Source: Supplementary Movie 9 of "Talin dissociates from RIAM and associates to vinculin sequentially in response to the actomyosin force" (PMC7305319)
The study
The authors use a cell-free assay with purified proteins to test how actomyosin and the adaptor protein RIAM affect binding of partners to the adhesion protein talin. A talin construct (R1-R2-R3 plus a C-terminal actin-binding domain) is fixed on disk-shaped micropatterns on glass; actin and myosin II in solution self-assemble and can pull on it.

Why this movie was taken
It compares three conditions side by side, all with disks coated with talin R1-R2-R3 and 100 nM EGFP-vinculin head (Vh): left, no actomyosin; middle, with actomyosin (AM; 2.4 µM actin, 50 nM myosin II); right, with actomyosin plus 500 nM mCherry-RIAM (residues 1-306). Only Vh fluorescence is shown, in the ImageJ fire colour scale (dark blue low, through purple, red and orange, to yellow/white high). Actin, myosin and RIAM are not displayed. There are no cells; the round spots are talin-coated disks. One image every 20 s, clock from 0 to 2220 s. Scale bar 10 µm.

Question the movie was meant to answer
How does Vh fluorescence on the talin disks change over time in each condition, and does it differ between them?

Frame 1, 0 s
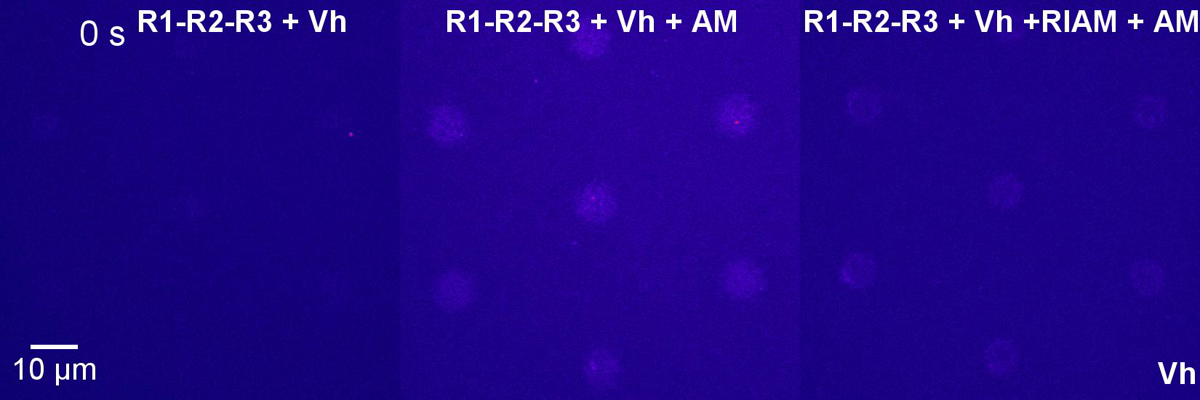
Each disk is a carpet of talin molecules anchored to the glass, a minimal stand-in for the talin layer of a cell adhesion. Talin's R1, R2 and R3 domains are folded helical bundles, and vinculin-binding helices are buried inside them. Other work shows that stretching by about 5 pN unfolds R3, exposing helices that vinculin head can capture (PMC10354202), whereas RIAM binds a folded surface on R2-R3 (PMC6927945). Here myosin II can pull on actin filaments held by talin's C-terminal actin-binding domain. EGFP-Vh lacks vinculin's tail, so its signal reports binding to talin without its own attachment to actin. The experiment asks whether actomyosin increases that binding and whether RIAM, by stabilising folded talin, opposes it.

At 0 s, little Vh has accumulated anywhere. Talin without actomyosin is barely distinguishable from the surrounding solution. With actomyosin, the disks already hold a modest, grainy Vh signal, while with RIAM they are fainter, some with slightly brighter rims. The early lead of the actomyosin disks may mean that binding began before imaging, but the solution around them is also brighter, so starting levels are not strictly comparable. The gain over time on each set of disks will be more telling.

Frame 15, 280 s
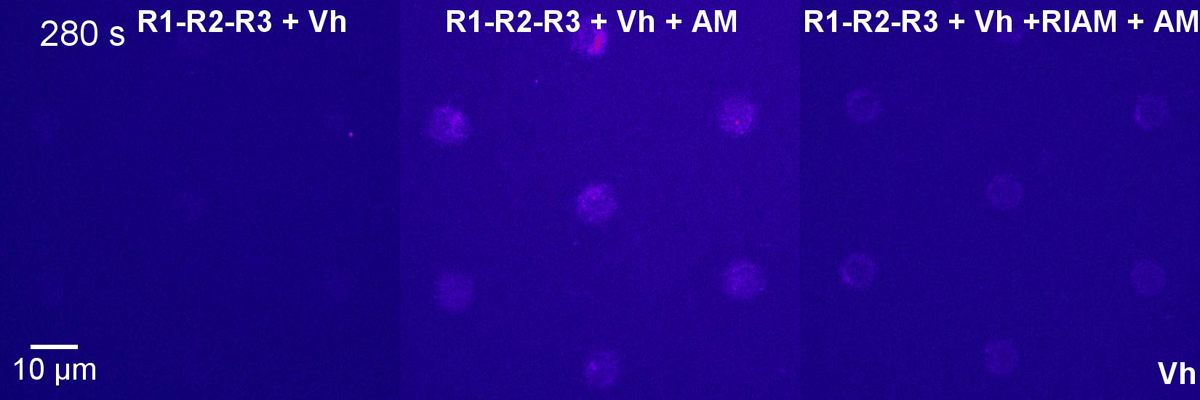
Talin under actomyosin is now capturing more vinculin head, and the gain is local rather than uniform. Over the first 100 s or so its disks barely change; then Vh rises on several of them, most clearly after about 180 s. One disk develops a streak-like patch much brighter than the rest of its surface, two others gain a coarser, brighter texture, and the lowest disks hardly change. The surrounding solution does not brighten, so this is binding at the talin surface, which supports a real gain beyond the initial offset.

The delay and patchiness would fit a contractile network that needs minutes to assemble and pulls harder on some talin molecules than others, exposing their buried helices. That is inference, since actin and myosin are not shown; local crowding of talin is another possibility.

Talin without actomyosin stays near background, and with RIAM the disks remain faint with slightly brighter rims, so neither shows a comparable gain yet.

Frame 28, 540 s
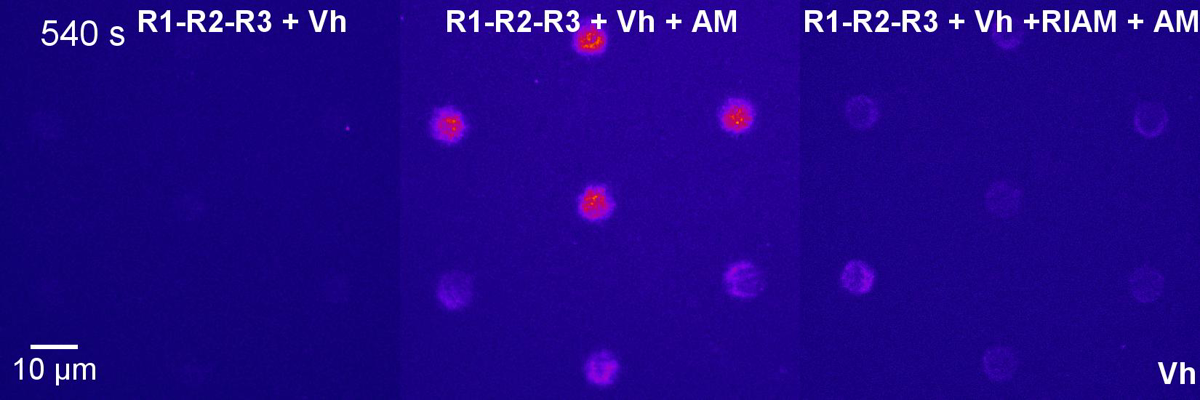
Vinculin head binding under actomyosin has entered a fast phase, with each disk switching at its own time. On the upper-right disk, Vh is patchy at 400 s, jumps across most of the surface by 460 s, and then rises little. Its neighbours follow similar courses, so by 540 s four disks carry dense Vh with intense puncta in the centre and a weaker, jagged fringe. The lower three lag; one of them develops curved Vh streaks.

Because disks in the same solution switch separately, something local to each disk probably sets the timing, such as its own actomyosin network becoming contractile. The streaks and fringe would fit talin being pulled along actin bundles, though contraction gathering Vh-bound talin inward could also brighten the centres.

With RIAM, one disk does gain Vh, first at its rim and then further inward, while the others stay faint. Any RIAM opposition is therefore incomplete. Talin without actomyosin remains near background, so time in Vh alone is not enough.

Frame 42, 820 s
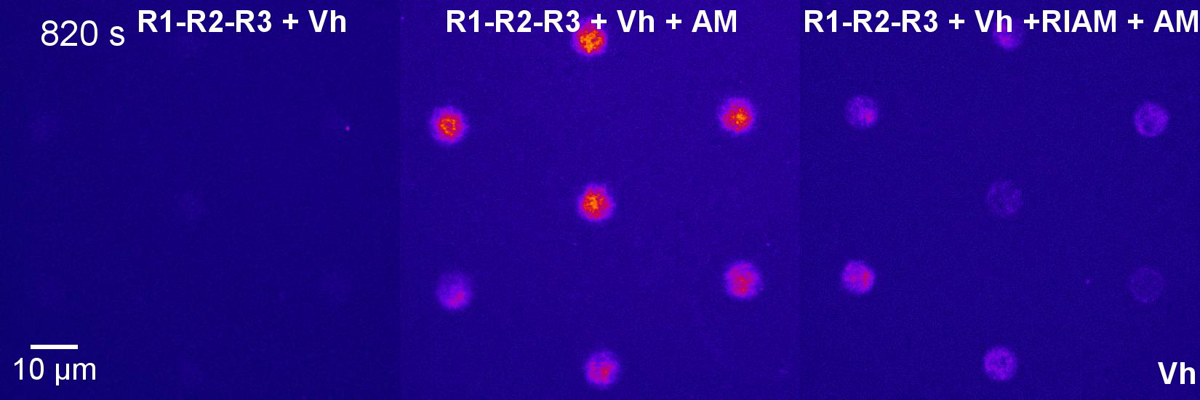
Vinculin head binding under actomyosin has dropped from its fast phase to a slower, steady climb on the four disks that switched early, while the laggards are still switching. Those early disks add roughly a fifth to a third more Vh between 540 and 820 s, mostly in their centres, with no sign yet of levelling off. The end of the fast phase is therefore not saturation; helices probably keep becoming available, only more slowly. The lower-right disk loses its curved streaks as Vh fills in across it by about 640 s, then brightens more slowly. The lower-left and bottom disks gain gradually and unevenly. No disk visibly loses Vh; other work shows that bound vinculin prevents talin from refolding (PMC10354202), which could help retain it.

With RIAM, binding is now spreading to more disks. The leading disk develops a dense patch on one side by 640 s, and several others fill inward from their rims, but two stay faint and none matches the early actomyosin disks, although the leader now exceeds the slowest actomyosin one. RIAM therefore seems to delay and limit Vh binding rather than block it, perhaps because pulling occasionally unfolds talin when RIAM is unbound. Weaker actomyosin on these disks could also explain the lag. Talin without actomyosin remains near background.

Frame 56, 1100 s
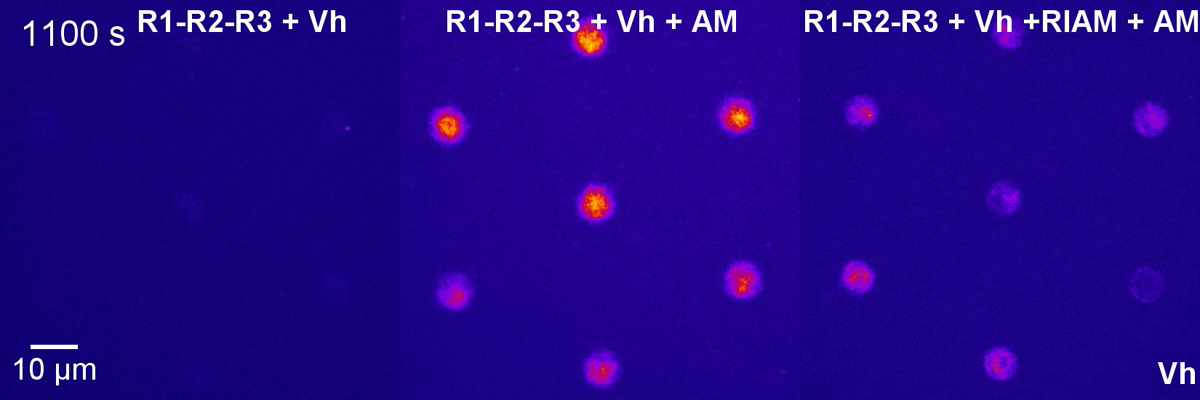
Talin in the presence of RIAM keeps capturing vinculin head, slowly and from local patches. The central RIAM disk, faint until about 800 s, starts to gain Vh on one side by about 840 s, and that side pulls steadily ahead. On its two left-hand neighbours, patches already present become denser in place. The lower-right disk still shows little beyond a faint rim, so only one clear holdout remains.

This gradual, asymmetric gain would fit rare openings of talin that Vh then traps, with RIAM making each opening less likely. Uneven pulling across the disk could produce the same pattern, and the movie cannot separate the two.

With actomyosin alone, the four early disks add about another quarter, at least as fast as in the previous interval. Their fringes stay weaker than their centres but brighten too. Contraction gathering bound talin inward could sharpen the core, but it would not raise the fringe and the whole disk together, so Vh is still binding. The lower-right disk's centre also rises, and the lower-left, slow until about 1040 s, then picks up and ends more than a third brighter than at 820 s. Talin without actomyosin remains close to background.

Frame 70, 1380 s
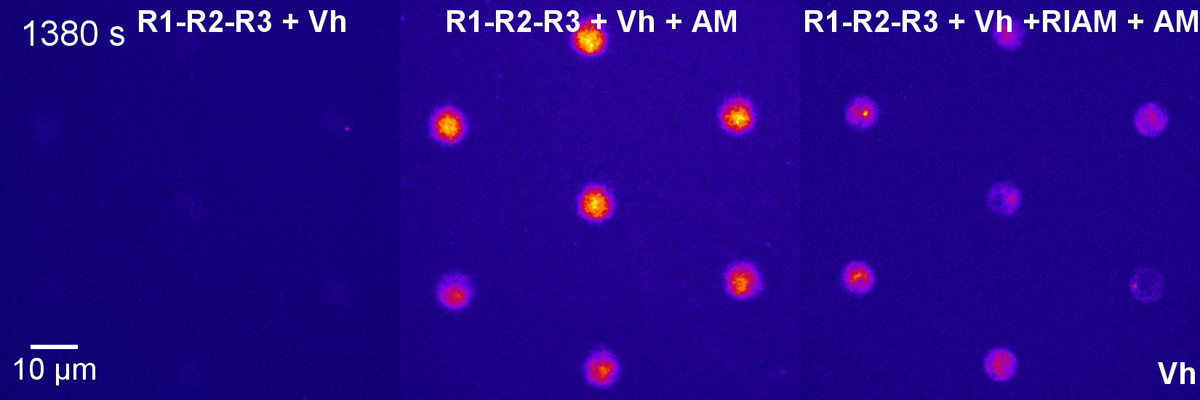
Talin under actomyosin is still binding vinculin head at an undiminished pace. On the four early disks, Vh puncta thicken and merge into a more continuous dense core, and the weaker fringe brightens as well, so each disk as a whole gains roughly a fifth. Net recruitment of Vh, rather than inward gathering of talin alone, must account for this, probably as further helices are exposed and occupied. The lower three disks gain about a third, mainly in their centres, and the lower-left still lags.

With RIAM, binding continues from established patches. The bottom and upper-right disks fill more evenly, the lower-left gains a dense central streak, and the central disk stays lopsided. On the upper-left disk, a compact Vh spot that had just appeared near the edge moves inward by about 1140 s and keeps brightening. Its movement suggests a Vh-containing cluster carried over the surface, perhaps on actin, more than a fixed site where pulling opens talin. The holdout acquires a small rim spot by about 1200 s, but its interior stays faint. RIAM disks thus keep gaining without matching the early actomyosin disks, although their leader is level with the slowest actomyosin one.

Talin without actomyosin is at most marginally above background.

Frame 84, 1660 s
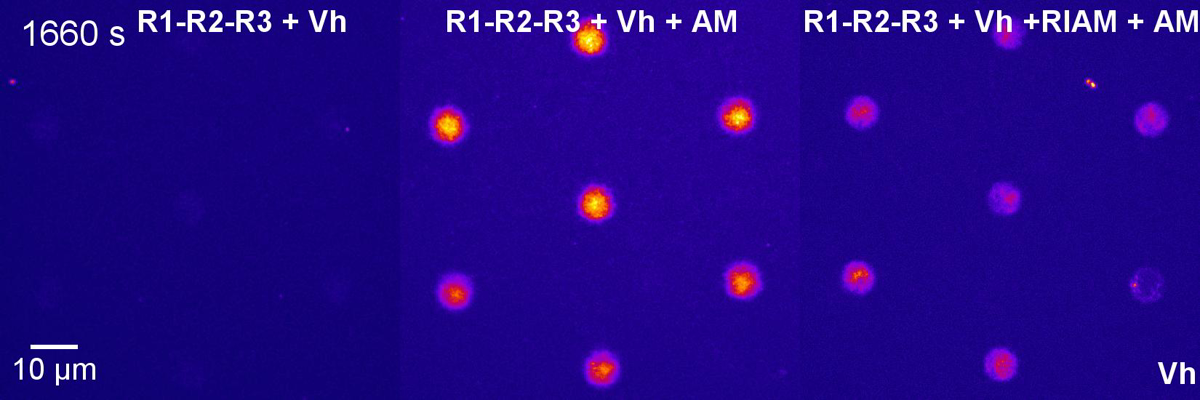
Vinculin head binding is now diverging between the two actomyosin conditions: without RIAM every disk keeps climbing, while with RIAM several disks have stopped gaining. On the early actomyosin disks, core and fringe both brighten and the total rises by about a tenth; the lagging lower-left disk gains about a third and fills in more evenly. Talin helices are probably still becoming available.

With RIAM, the lower-left disk holds its level and its central streak, and the upper-right and bottom disks are nearly flat. The central disk, a late starter, still gains about a third as Vh spreads into its dim side, and the holdout stays faint. Disks therefore stall individually. In other work the vinculin D1 domain leaves talin R3 extremely slowly (PMC10354202), so the stall more likely means that new openings have become rare than that binding balances release, although weakening contraction or bleaching could contribute.

The compact spot on the upper-left RIAM disk fades out between 1420 and 1480 s while the Vh around it remains. Another sits near that disk's edge from about 1580 to 1640 s and then goes, and at 1660 s a bright paired cluster lies between disks, off the talin. These are probably loosely attached aggregates rather than sites of concentrated pulling.

Talin without actomyosin remains near background.

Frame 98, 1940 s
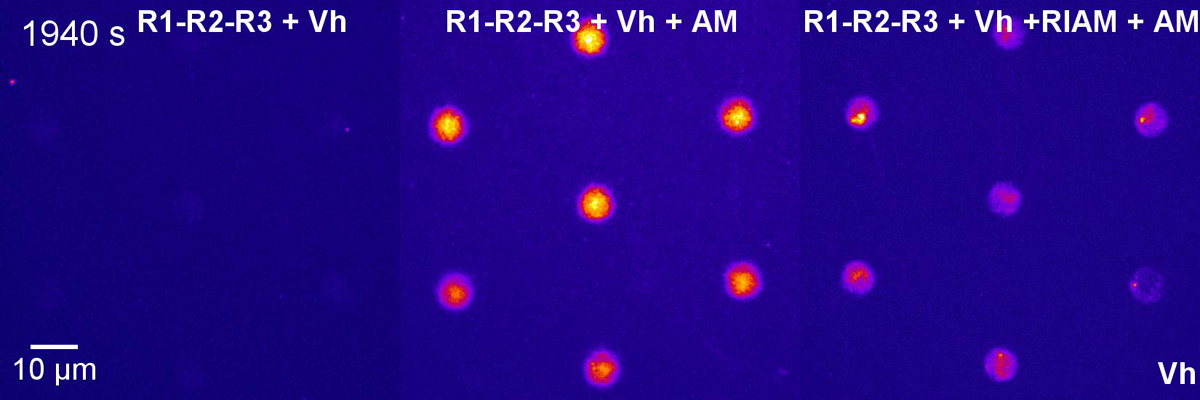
Vinculin head binding continues under actomyosin alone and is largely stalled with RIAM, so the gap keeps widening. Without RIAM, all disks, early and late, add roughly another tenth, in their cores and fringes alike. Talin on these disks is not yet saturated, and helices are probably still being exposed. No disk visibly loses Vh, consistent with its slow release from talin.

With RIAM, the upper-right and bottom disks are nearly flat beneath their spots, the lower-left dips slightly, and the central disk still gains a little; the holdout's interior stays faint. RIAM therefore continues to hold binding well below the actomyosin level, or contraction on these disks has weakened.

Compact Vh clusters arrive and leave. The pair seen off the disks at 1660 s is probably the one on the upper-right disk at 1680 s; it moves inward and is gone by 1840 s, and another is there from 1920 s. A very bright cluster appears on the upper-left between 1900 and 1920 s, and a fainter spot creeps from the bottom disk's rim toward its centre. Abrupt landings and inward drift look like Vh-containing aggregates carried over the surface, perhaps on contracting actin, rather than talin gradually unfolding, so they should not be counted as gain.

Talin without actomyosin remains near background.

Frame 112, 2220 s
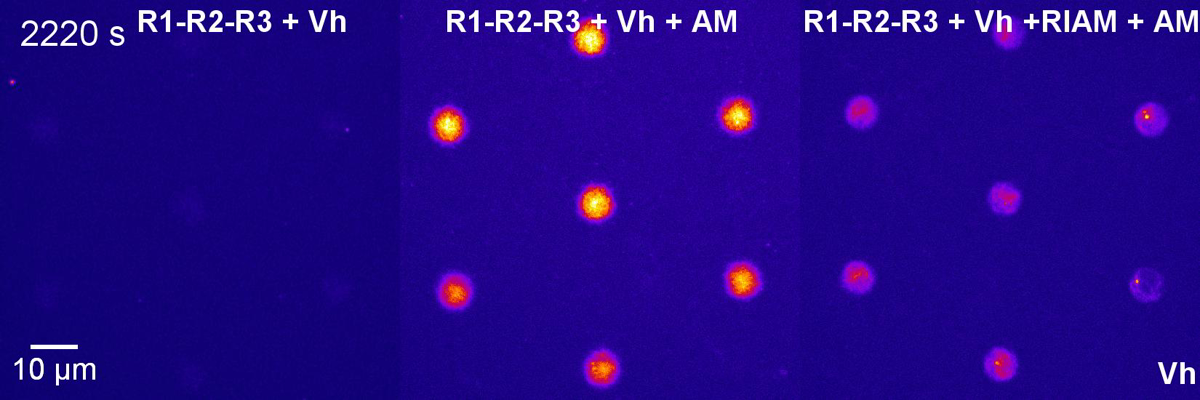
Vinculin head binding under actomyosin alone is still rising when the movie ends, by about another tenth since 1940 s, so neither saturation nor a balance of binding and release has been reached. Vh keeps its dense cores and weaker fringes, both slightly brighter. With RIAM, Vh stays much lower and patchy: the disk that led is now about a tenth below its earlier peak, the central one still creeps up, and the holdout remains weak, though Vh increases along its rim in the last 100 s or so. The decline would fit slow release or bleaching no longer offset by new binding. Talin without actomyosin is still near background.

The bright Vh cluster on the upper-left RIAM disk shifts and changes shape, reaches the edge by 2120 s and is gone by 2160 s, leaving modest Vh behind. The upper-right cluster wanders across its disk, and the bottom disk's spot reaches the centre. Such mobility supports loosely attached aggregates, possibly tethered to actin, rather than Vh locked onto anchored talin.

Overall, actomyosin strongly promotes Vh binding and RIAM limits it, as expected if pulling exposes talin's helices and RIAM stabilises its folded bundles. The movie shows neither unfolding nor force, so weaker actomyosin with RIAM remains possible within it.

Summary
Talin's R1-R2-R3 bundles bury vinculin-binding helices. In other work, about 5 pN opens R3 and exposes them (PMC10354202), while RIAM binds folded R2-R3 (PMC6927945). EGFP-Vh lacks the vinculin tail, so its signal reports binding to talin.

Without actomyosin, talin captured almost no Vh through 2220 s. With actomyosin, disks began with a modest signal, then gained Vh locally from about 180 s. Four switched quickly, carrying dense Vh by 540 s; three lagged and stayed lower. After the fast phase, every disk kept climbing to the last frame, in core and fringe, with no plateau.

With RIAM, Vh binding came later, usually from rims and patches. It spread to most disks by 1100 s, and several stalled from about 1500 s; the leading disk then declined slightly, the central one kept rising, and one stayed faint inside. The likely mechanism is that pulling exposes helices, Vh occupies and holds them, and RIAM makes opening rarer. Actin, force and unfolding were not shown.

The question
Vh fluorescence stays near background without actomyosin, rises strongly and continuously with actomyosin, and rises later and less with actomyosin plus RIAM. The movie answers this clearly as a qualitative comparison. The starting difference at 0 s is small beside the later gains; 540 s shows the earlier rise without RIAM, 1100 s the partial RIAM response, and 1660 and 2220 s a gap that is still widening, to roughly threefold on the display scale. The slowest actomyosin disk and the best RIAM disk overlap until about 1400 s. Background and starting levels differ between fields, so fold changes need raw intensities, and only about seven disks per condition are visible.

The cause is only partly answered. RIAM stabilising talin fits. Weaker actomyosin, or RIAM occupying Vh directly, since weak RIAM-vinculin binding is reported in vitro (PMC12828031), is not excluded here. The paper's matching movie with talin R11 argues against both: even 3 µM RIAM leaves Vh recruitment by actomyosin undiminished. Near-zero binding without actomyosin is not universal, because in the paper's first movie unpulled R1-R2-R3 slowly gains appreciable Vh.

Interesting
First, disks sharing one solution switch at different times, and one RIAM disk never fills. Local actomyosin assembly may set the timing. In the paper's first movie, where actin is shown, actin rises on each disk 30-120 s before Vh, which supports this. Imaging actin with Vh in the present three conditions, and measuring talin density per disk, would test it here.

Second, Vh forms a dense core within a weaker fringe under actomyosin, whereas several RIAM disks fill from their rims. Both core and fringe keep rising, so inward gathering of bound talin cannot be the whole explanation; pulling geometry may determine where talin opens. The mechanism is a guess. Labelled talin, with a tension sensor, would separate these explanations.

Third, bright Vh clusters land, move and vanish on RIAM disks from about 1100 s, leaving the underlying Vh in place; one creeps from rim to centre over about 5 min. They are probably loosely attached aggregates, perhaps carried on actin. Off-disk specks in the paper's seventh movie carry both RIAM and Vh, so mixed RIAM-Vh aggregates are plausible. Imaging all three proteins, and repeating with centrifuged proteins or inhibited myosin, would help.

